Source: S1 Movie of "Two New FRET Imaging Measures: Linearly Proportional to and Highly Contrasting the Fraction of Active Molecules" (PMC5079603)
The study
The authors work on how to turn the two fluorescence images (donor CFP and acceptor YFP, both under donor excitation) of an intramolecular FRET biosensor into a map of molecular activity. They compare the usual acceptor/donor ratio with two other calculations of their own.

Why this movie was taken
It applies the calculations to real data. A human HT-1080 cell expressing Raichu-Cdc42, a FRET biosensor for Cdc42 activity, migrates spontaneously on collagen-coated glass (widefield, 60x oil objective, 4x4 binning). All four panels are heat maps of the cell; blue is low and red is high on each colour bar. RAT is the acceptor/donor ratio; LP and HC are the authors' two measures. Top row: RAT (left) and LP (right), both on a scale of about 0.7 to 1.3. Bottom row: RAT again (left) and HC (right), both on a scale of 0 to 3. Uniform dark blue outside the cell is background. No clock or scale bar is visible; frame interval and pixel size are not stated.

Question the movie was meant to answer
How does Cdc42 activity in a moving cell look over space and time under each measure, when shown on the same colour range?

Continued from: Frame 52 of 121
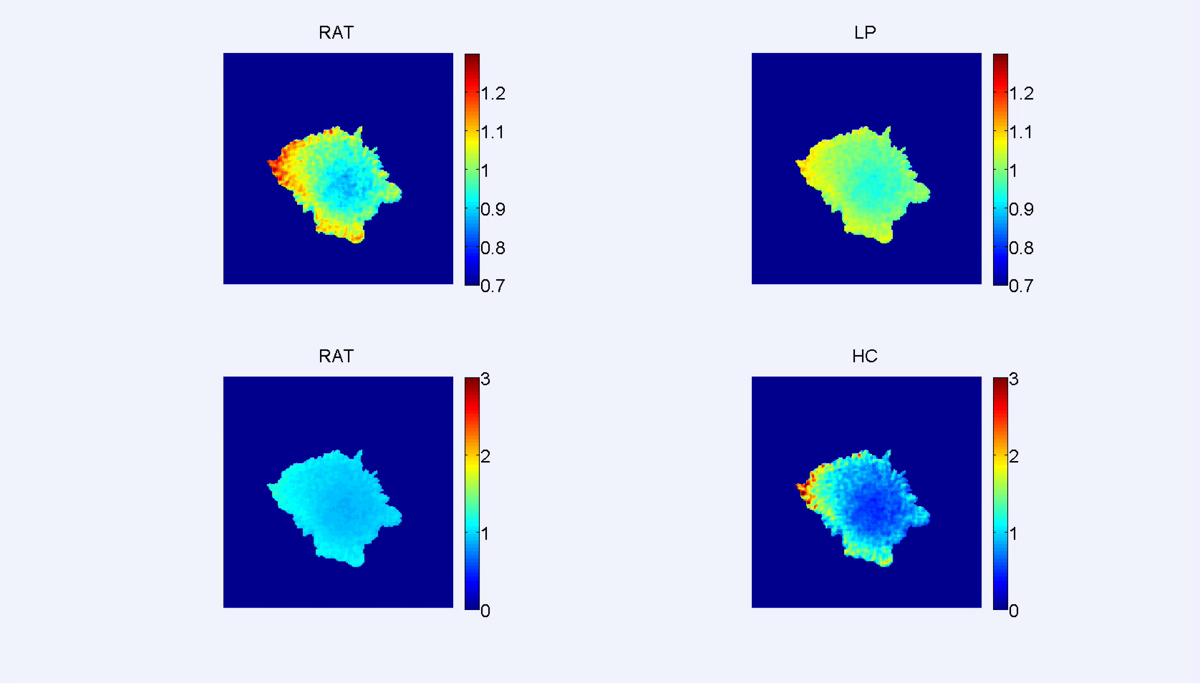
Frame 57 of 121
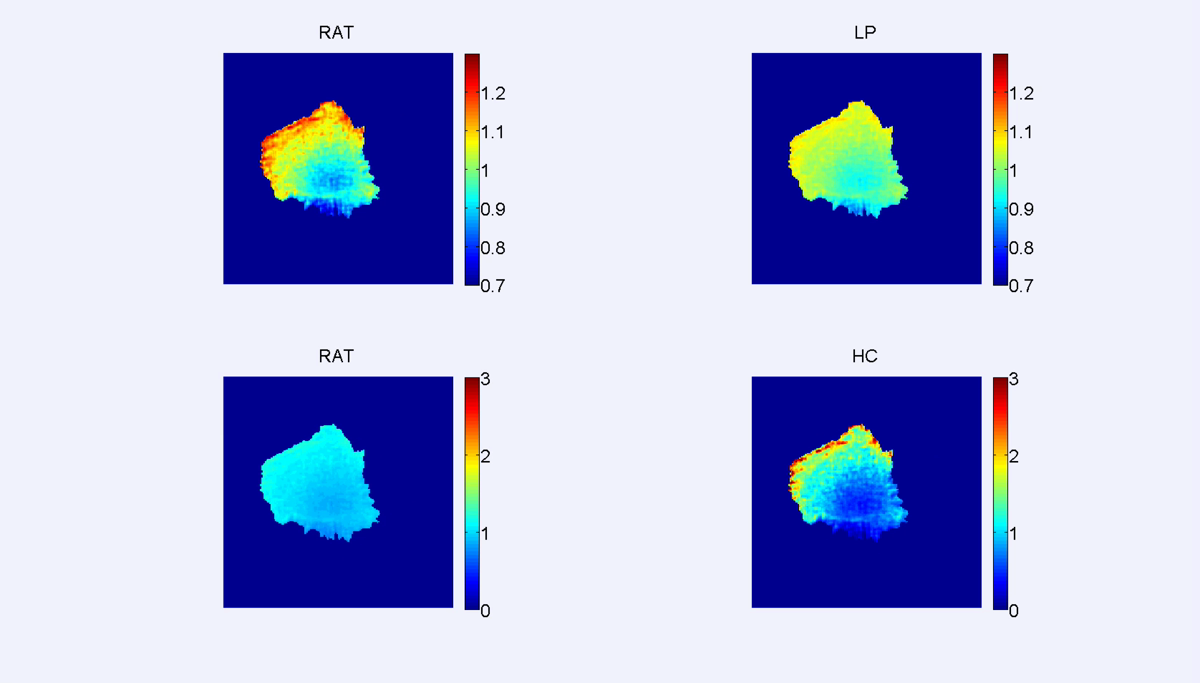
The cell consolidates a front-rear axis: its wedge broadens into a continuous leading margin, and the last rear-derived lamella is pulled in. The pointed wedge fills out at its sides. The neighbouring edge sits at about 1.1 before it moves, then brightens to 1.15-1.2 as it pushes out a new corner. One Cdc42-active band now links both, strengthening the idea that activity spreads sideways. At this corner, unlike the wedge, raised activity does come before outward movement.

The lamella half that survived its sister did so only briefly. Its RAT falls from about 1.1-1.15 to 1.05 as it narrows with its tip nearly in place, then the tip withdraws near 1.0, a sixth fall-then-withdraw sequence. The knob is absorbed as well.

The deepest low appears only after most of this withdrawal: the spiky rear rim drops to about 0.8, then 0.75, while retracting slowly. So it probably marks a collapsed rear rather than triggering collapse, although thin, dim edge pixels could exaggerate it. A band near 1.0 separates it from the central low, clearest in RAT, suggesting two distinct low zones.

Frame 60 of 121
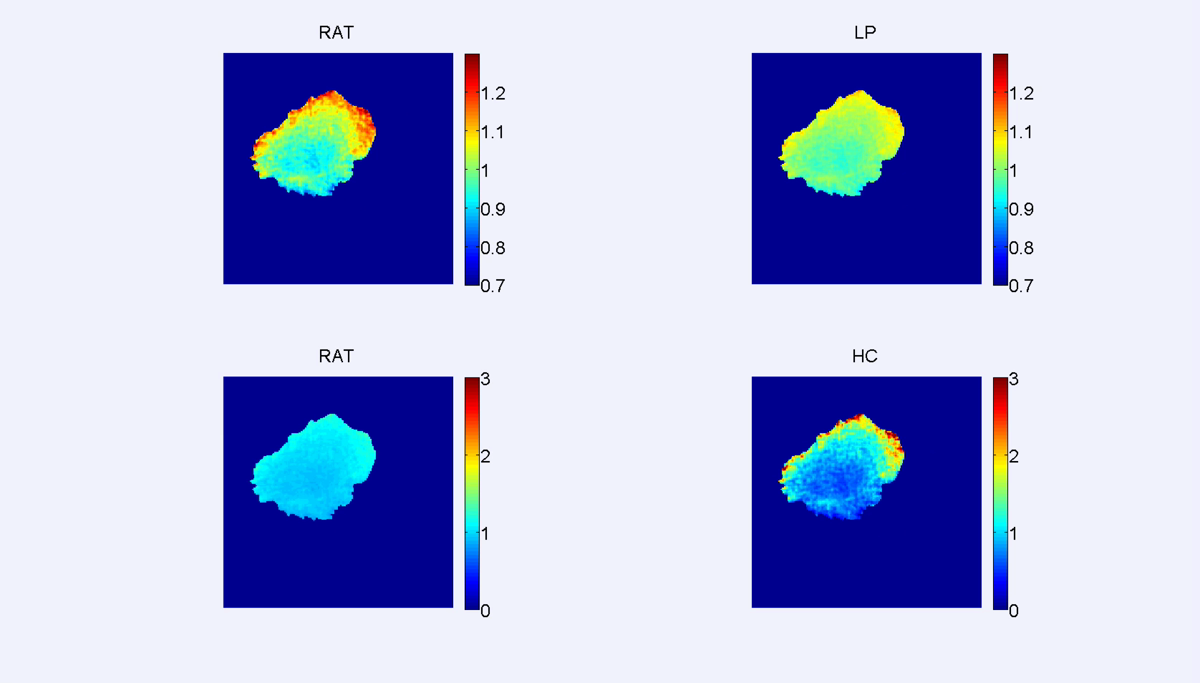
The cell finishes pulling in its rear and opens a new front on the flank beside the leading margin. The remaining rear corner withdraws in a single fast step, and the spiky rim then follows and smooths, as expected if the last adhesions release under contractile tension. The rim rises from about 0.75 to 0.85-0.9 as it is drawn in, and the central low also softens to about 0.93. This again fits a deep low that lasts only while a rear is collapsing, although thicker, brighter edge pixels could contribute.

On the flank, a small spike near 1.05-1.1 widens into a knob as it brightens. In the last step it expands abruptly into a rounded lobe at about 1.2, filling the notch beside the front corner. Activity and protrusion rise together, so neither clearly leads.

Meanwhile the wedge's Cdc42 band breaks into patches, and the stretch between them falls towards 1.1 and dents slightly, most clearly in HC. Activity may be shifting to the new lobe; earlier behaviour suggests the weakened stretch could withdraw.

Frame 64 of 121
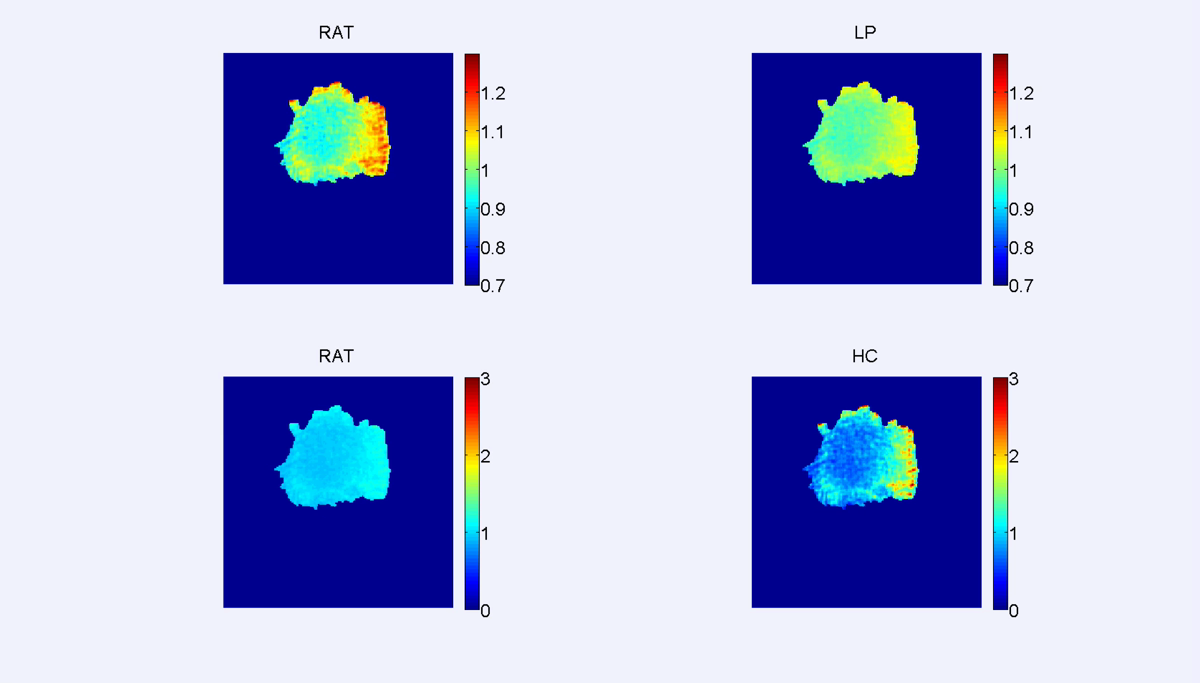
The cell turns again, abandoning the far corner of its old front and making the new flank lobe its main leading edge. That corner's RAT falls from about 1.15-1.2 to 1.1 and then 1.0 while it sharpens to a point with its tip nearly in place. It is then pulled in within one fast step, leaving small spikes. This is a seventh fall-then-withdraw sequence, consistent with protrusive support weakening before contractility releases the adhesions. The adjoining dented stretch also caves in, as expected, leaving a small knob near 1.1.

Meanwhile the flank lobe broadens into a nearly straight front at 1.15-1.2 and advances modestly. Between the two, the remaining old front holds its position and even edges outward, although its high-activity rim thins and dims in RAT and HC.

The former rear rim recovers from about 0.85-0.9 to 1.0-1.1 without clear spreading, so it may be primed for protrusion, or merely relaxing after collapse. The central low shifts toward the abandoned side, probably following the thick cell body as the polarity axis rotates.

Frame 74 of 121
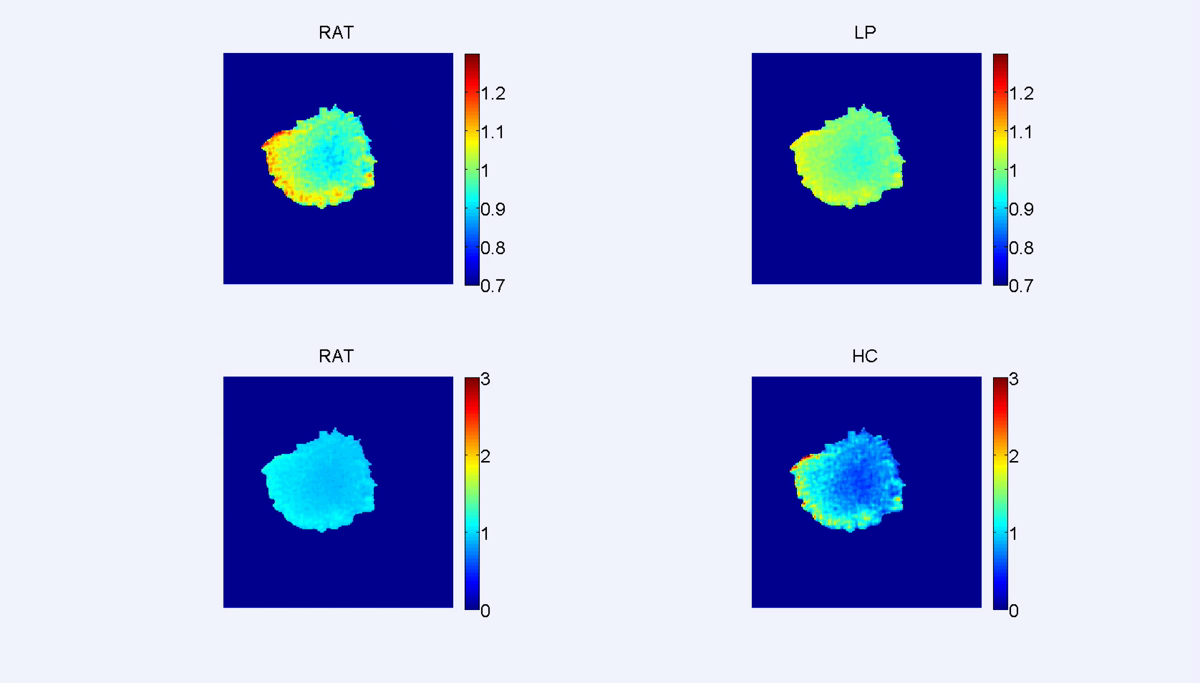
The cell reverses polarity, turning its former rear and the corner it had just abandoned into one leading edge and giving up the flank lobe, so that lobe's lead was brief. The rear margin, which had recovered to 1.0-1.1 without spreading, pushes out a corner near 1.1. On the abandoned-corner side RAT climbs from about 0.95 to 1.05 while the edge is still stationary, and only then does it advance. Together they broaden into a convex front at about 1.1-1.2, brightest on that second side. This supports my suggestion that the margin was primed, with local GEF activity probably renewing Cdc42-driven actin assembly. A side that has just collapsed can evidently be reused within a few frames.

Meanwhile the flank lobe dents and splits in two. The dent dims as it forms, so neither change clearly leads. Both halves then drop from about 1.15 to 1.0-1.05 with their tips nearly in place before being drawn in, extending the fall-then-withdraw pattern. The overlap between the two fronts suggests competition for a shared pool of regulators, though none is imaged.

The withdrawn side becomes a spiky rim near 0.9-1.0, and the central low shifts toward it. A small knob there still reaches about 1.1, so the new rear is not uniformly inactive. HC shows the reversal most strongly, LP only faintly.

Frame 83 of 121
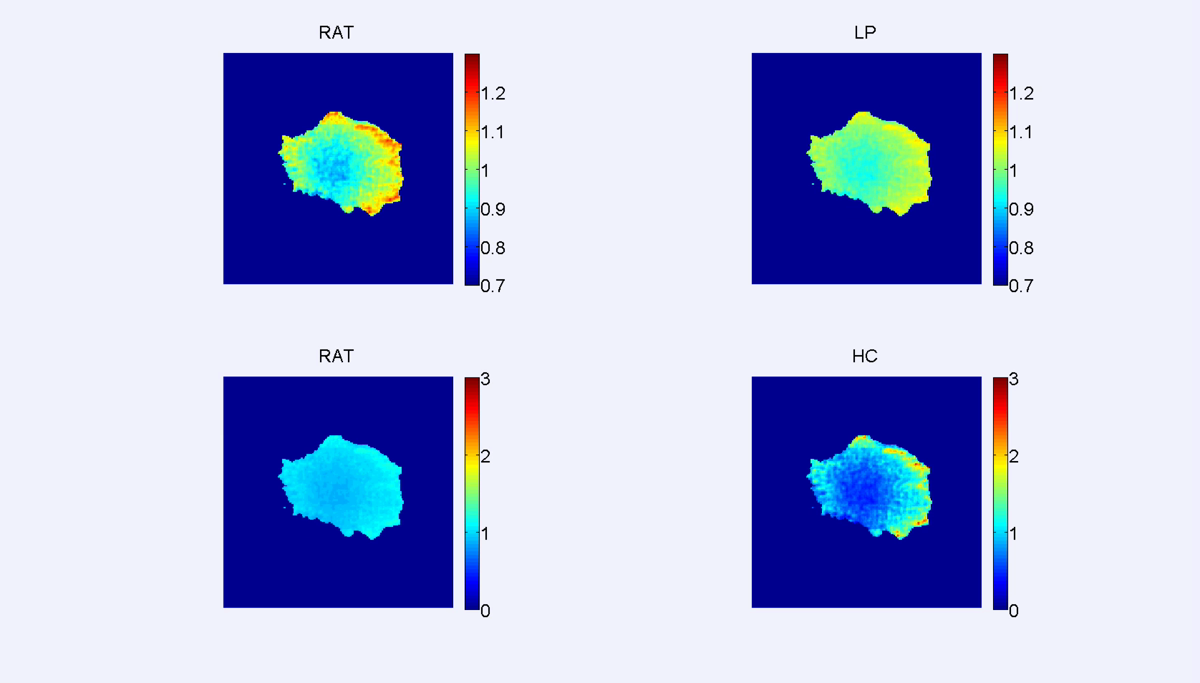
The cell reverses polarity again: the side abandoned last time becomes the leading edge and the newly formed front is pulled in, so that front's dominance was also brief. The takeover starts near the small Cdc42-active knob (RAT about 1.1) that persisted on the spiky rim. The rim beside it rises from about 0.97 to 1.05 before it moves outward; then a corner pushes out and the edge broadens into a convex front at about 1.1-1.15. The knob may have retained GEFs and actin regulators that seeded this recovery, though neither is imaged.

For a short time both ends are active. The old front stops advancing, then drops from about 1.15 to 1.05 while nearly holding position, before withdrawing to a narrower, ragged end near 1.0. This repeats the fall-then-withdraw order and fits competition between fronts for shared regulators.

The central low deepens slightly, to about 0.88-0.9, and now lies toward the withdrawing side, consistent with a new rear, although cell-body thickness may contribute. HC shows the reversal clearly, LP weakly.

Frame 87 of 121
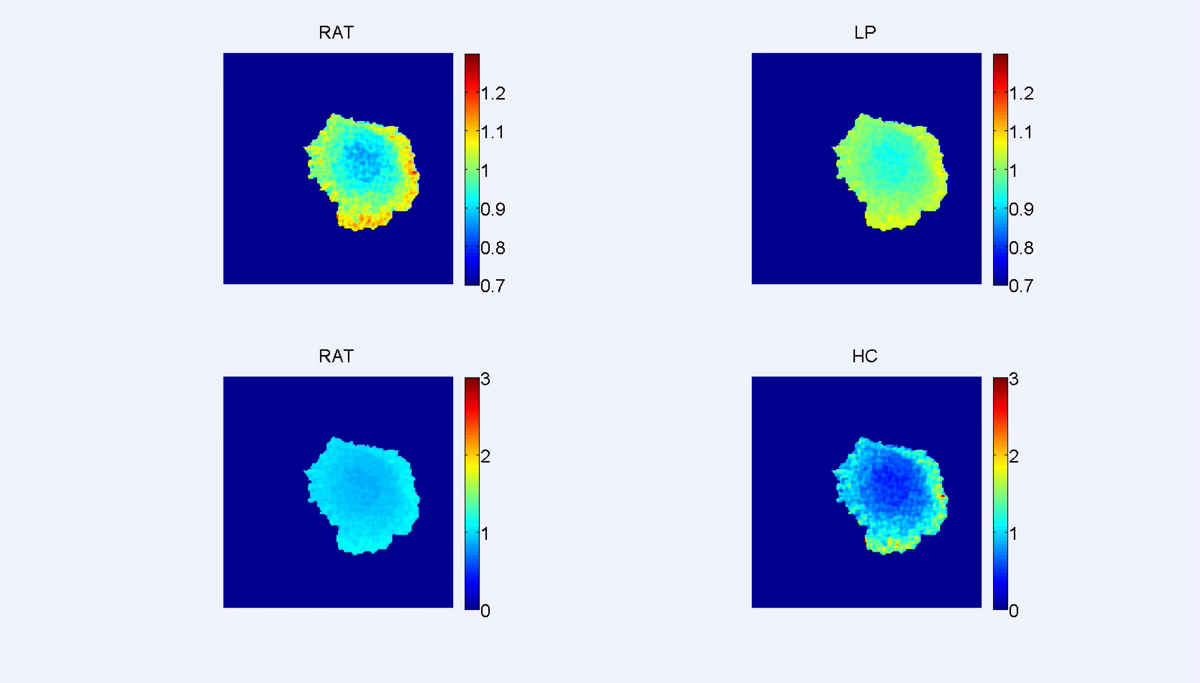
The cell moves its body toward the active margin while turning that front toward one side. The old front's ragged end withdraws, fastest in the middle of the interval, then slows and leaves small spikes. The opposite edge creeps outward, and the central low (RAT about 0.88-0.9) shifts the same way, probably with the thick cell body. Protrusion and rear retraction therefore produce real displacement here, nearly a fifth of a cell diameter.

Beside the leading margin, a small bump and the neighbouring corner lengthen separately at about 1.1. The gap between them then fills, making one rounded lobe at about 1.1-1.15. This resembles the early merging of spikes into lamella and fits branched actin filling between them, though actin is not imaged.

The far side of the front dims from about 1.15 to 1.05 as its outward creep slows, most clearly in HC. Earlier behaviour predicts withdrawal there. The retracting rim stays near 1.0-1.1, so this retraction needs no deep local low.

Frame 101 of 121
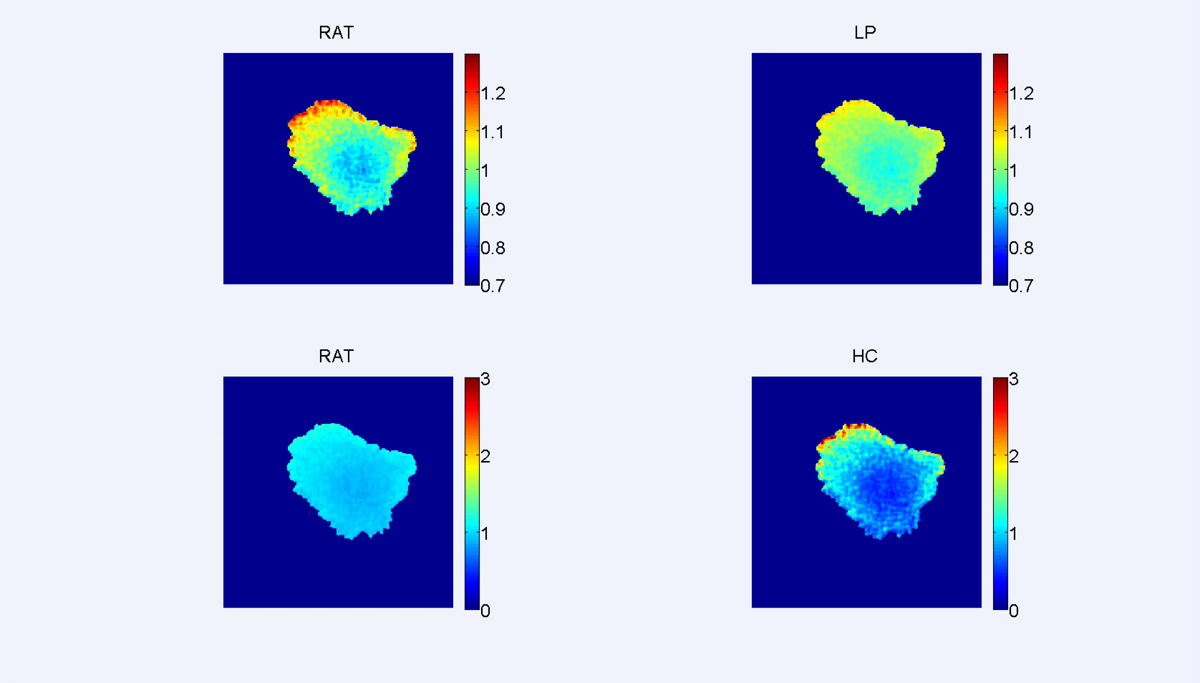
The cell swings its front around a body that ends only a fifth of a diameter away, abandoning the lobe formed last time and rebuilding a leading edge on the flank it had just withdrawn. The lobe first advances at RAT about 1.1-1.15, while the dimming far side of the old front becomes spiky and retracts, as predicted.

Activity then spreads from the lobe along the neighbouring flank, but its timing differs from place to place. The edge that becomes the second corner sits at about 1.1 for several frames before it advances. The stretch next to the lobe brightens as it moves, and the pointed protrusion is already extending before it brightens most. The gap between protrusion and corner then fills into a smooth, convex front at about 1.15-1.2. Local GEF activation could prime one site while growth reinforces Cdc42 at another, though neither GEFs nor actin is imaged.

The abandoned lobe repeats the fall-then-withdraw order: its growth stops, it drops to about 1.1, then 1.05, with its tip nearly in place, before fast withdrawal leaves a ragged rear near 0.95-1.0. The handover again suggests competition for shared regulators.

A smaller corner on the recently withdrawn side re-extends at about 1.1, so the new front is not exclusive. HC separates it and the front most sharply from the low body.

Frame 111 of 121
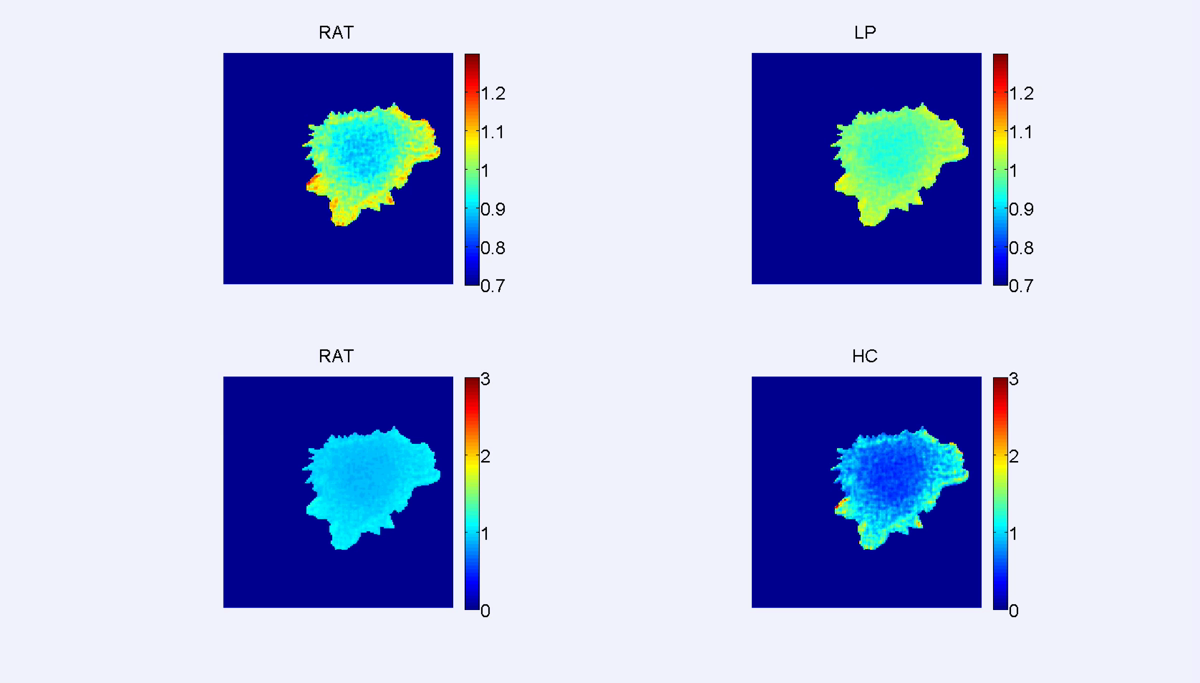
The cell dismantles its front again, handing the lead to the neighbouring corner and partly reactivating its rear. Cdc42 activity spreads sideways along the margin from the old front: the notch beside that corner fills at RAT about 1.15, and the corner then swells into a rounded lobe and advances. The old front falls from about 1.2 to below 1.1 while still holding a pointed tip, then withdraws to a spiky rim near 1.0. This repeats the fall-then-withdraw order; because its outward growth slows at about the time its activity falls, lost protrusive support and a stall that lowers Cdc42 are both possible, and neither actin nor myosin is imaged.

The former rear first narrows to a point, then extends as it rises from about 0.95 to 1.05-1.1, so neither change clearly leads. A small knob on the otherwise retracting side also brightens to about 1.15; a similar knob preceded an earlier reversal.

By the end the new lobe dims to about 1.05-1.1 while its tip still creeps outward, most clearly in HC, so its lead may already be weakening. The central low now lies toward the withdrawn side.

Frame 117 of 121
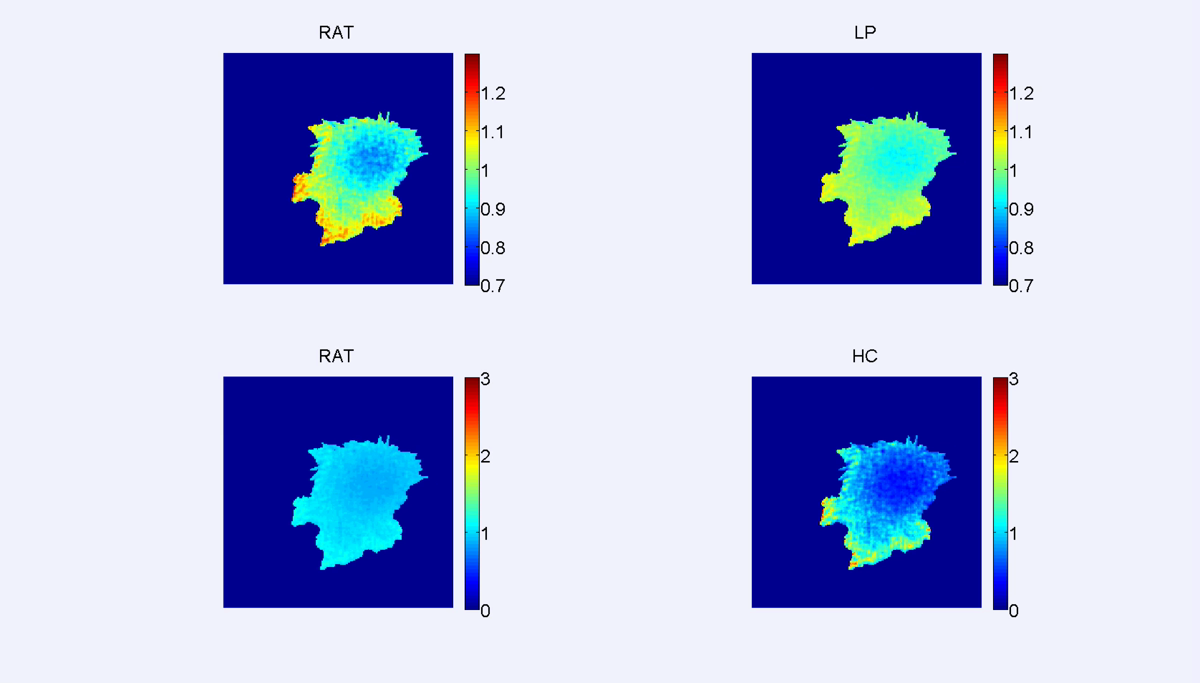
The cell reverses polarity again, rebuilding its former rear into a broad Cdc42-active front while it abandons the rounded lobe. The old rear's tip advances steadily, and the gap to a neighbouring small corner fills, making one lamella at RAT about 1.1-1.15. As in earlier mergers, branched actin may be filling between protrusions, though actin is not imaged. The bright knob beside it grows into a blunt foot at about 1.15. A similar knob came before an earlier reversal, so such patches may mark where GEF activity persists and can seed protrusion.

The abandoned lobe keeps weakening, apart from a one-frame flicker at its tip. It fades from about 1.1 to 1.0 while its tip still holds, and only then withdraws, ending as a spiky rim near 0.95 with thin projections, probably retraction fibres. This repeats the fall-then-withdraw order.

The central low deepens slightly, to about 0.85, now lying toward the retracting side, probably following the cell body. HC contrasts the two ends most strongly.

